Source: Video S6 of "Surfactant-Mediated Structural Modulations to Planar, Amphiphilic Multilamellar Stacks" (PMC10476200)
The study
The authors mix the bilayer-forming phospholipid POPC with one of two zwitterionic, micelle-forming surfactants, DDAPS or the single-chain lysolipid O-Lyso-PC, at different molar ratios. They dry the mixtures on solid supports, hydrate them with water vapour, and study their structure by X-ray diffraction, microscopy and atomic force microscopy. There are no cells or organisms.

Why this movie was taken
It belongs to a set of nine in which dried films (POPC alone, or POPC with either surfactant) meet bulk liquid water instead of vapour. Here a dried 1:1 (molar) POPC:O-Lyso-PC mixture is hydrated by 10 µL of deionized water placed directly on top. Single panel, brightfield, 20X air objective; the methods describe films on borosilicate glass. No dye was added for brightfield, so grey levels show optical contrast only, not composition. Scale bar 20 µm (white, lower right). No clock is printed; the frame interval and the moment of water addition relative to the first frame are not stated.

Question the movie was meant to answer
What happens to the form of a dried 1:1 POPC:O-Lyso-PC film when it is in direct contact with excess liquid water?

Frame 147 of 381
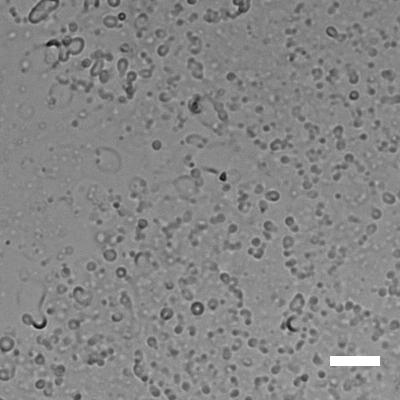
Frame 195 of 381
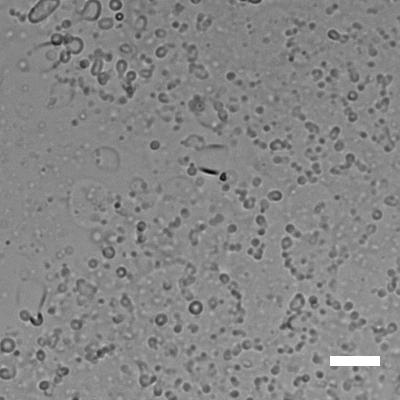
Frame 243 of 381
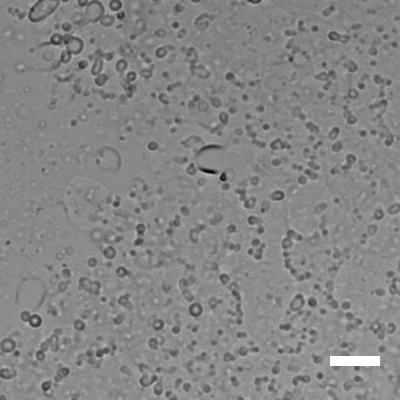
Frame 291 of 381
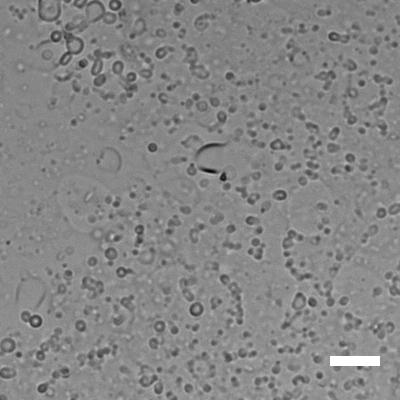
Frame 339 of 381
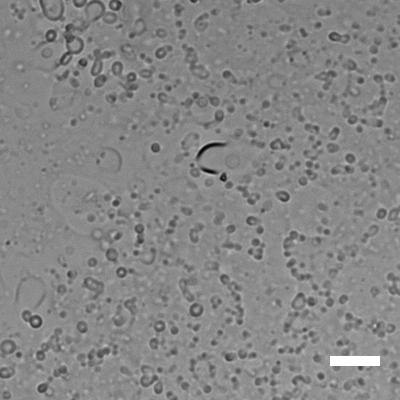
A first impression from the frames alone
Scattered lobed bodies reorganise into a stable necklace of beads around a rounded, bead-poor patch. Frames: at frames 109–131 the area holds a bag and separate lobed bodies. By about 153 they read as an arc, and by 218–243 evenly sized beads form a necklace spanning roughly 20 µm around a smooth patch, continued in places by a very fine line. It then keeps its place to the end. Known: lipid tubes can pearl under tension or curvature stress. Inference: a pearled tube could have formed in place, or vesicles could sit at the contact line of a large, thin membrane too pale to see clearly. The second reading would mean that hidden giant compartments sort and position the visible vesicles.

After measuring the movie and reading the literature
Bead arc beside faint outlines, part fixed
In one wetted lipid and lysolipid film, a curved row of eight small lipid beads forms partly from beads that were already in place and partly from beads that shift about 7 micrometres while a very faint rounded outline beside them widens, but the row does not enclose an empty patch and no cause is shown.

Three things should be said first. Whether an arc this regular exceeds chance was not tested, the empty patch it was said to surround failed its test, and nothing here shows what the faint outlines are made of or that they push anything.

When water reaches this dried film of equal parts phospholipid and lysolipid, it breaks into hundreds of small dark lipid bodies. The first reader saw some of them form a necklace around a smooth patch, and suggested either a lipid tube pearling in place or vesicles gathered at the edge of a large, pale membrane.

The arc itself is real. Eight beads at frame 243, picked by eye, fit a circle about 21 µm across over 126 degrees. It is open, not a ring. Five of the eight could be followed from frame 112 to 370: three stayed within 1.7 µm and two moved about 7 µm. The left row was already a line of lobes at frames 98-109, and refocusing at frames 99-118 makes the 'before' look more scattered than it was. The row may be a lobed tube rounding up, but this lens cannot show necks.

The patch is not supported. The arc's interior holds as many beads as expected, the largest gap nearby is ordinary (p=0.36), and beads do not move away from the arc's centre.

Averaged frames instead show faint rounded outlines above and to the lower right of the arc. Four of six edge traces moved outward and two did not. The best, the upper outline's left edge, moved about 3 µm by frame 185 in both rows measured. Mean bead motion around that outline is outward (14 beads, p=0.035), the lower-right one is not significant (p=0.055), both sites were chosen after looking, and a few long tracks carry the mean. The beads also keep moving after the edge has stopped. I therefore favour only modestly (0.45) a compartment widening beside the arc and displacing its upper beads against a fixed row.

Of five other movies opened, two show pale compartments and one (1:1 POPC:DDAPS) has beads on a rim by eye, not beyond chance. The three richer in lysolipid did not show it in the frames viewed.

The paper describes dissolution and floating amorphous particles. The nearest work opened, on surface-adhered compartments that swell from lipid tubes, makes this at most one new example of a known behaviour. A membrane dye would settle it.

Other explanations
1) In-place rounding of one lobed or tubular body, for the left half. Seen: 3 linked left beads move no more than 1.7 µm from a line of lobes already present. Untested: any necks, not resolvable at NA 0.25. Against: does not explain the 2 beads that move 7 µm. Compatible with the best explanation; as the whole story 0.2. 2) Chance alignment with pattern-picking among about 100 beads in that quarter of the field: void size and nearest-neighbour spacing match random fields; arc-shape null not run; only 2 of 5 linked arc beads moved together. 0.25. 3) Beads left on a former film ledge, as on dried ridges in S8 and S9: possible for the left line, but the main dry-film edge in frame 1 lies farther left. 0.05. 4) Focus or drift alone: median bead shift under 0.1 px and left beads stay while neighbours move, so it cannot make the arc, though refocusing at 99-118 alters the 'before' look. 0.05.

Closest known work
Nearest, opened: PMC8399221, surface-adhered lipid nanotubes swell into spherical compartments that grow, fuse and form colonies. Same: compartments swelling among connected lipid bodies on a solid. Differs: other lipids and route; the passages read describe no displacement of beads into an arc. PMC12716198 (opened): low-salt thin-film hydration gives surface-attached buds or foam-like mesophases before giant vesicles; no 50 mol% lysolipid and no arcs in the passages read. PMC10598287 (abstract only): lysolipid asymmetry makes 20-30 nm daughter vesicles bud; scale and route differ. Left as new: only the single arc, part fixed and part displaced, beside a widening faint outline in a lysolipid film described as dissolved.

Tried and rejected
Went against the reading: void size not beyond chance, p=0.36; arc interior not bead-poor; nearest-neighbour spacing within the random range. No outward motion about the arc's own centre, -1.54 px, p=0.93, so a compartment swelling inside the arc is not supported. Lower-right outward motion p=0.055; no effect at either site in frames 241-373, p=0.40 and 0.13 (expected if growth had stopped, but equally if there is no effect). 2 of 6 edge traces static or slightly inward. Circle search gave equal or higher scores elsewhere because of bead halos. A first edge trace of the upper-left edge in a check went the wrong way (282 to 287) because it followed a bead; the narrower corridor in a check was set after seeing this. Edge-bead correlations discarded: slow one-way trends, unrelated pairs reach |r| 0.97. S2 rim occupancy not significant, p 0.06-0.43. Not run: arc-shape null, hand check of long tracks, timing test of edge against beads. Failed scripts: checks.

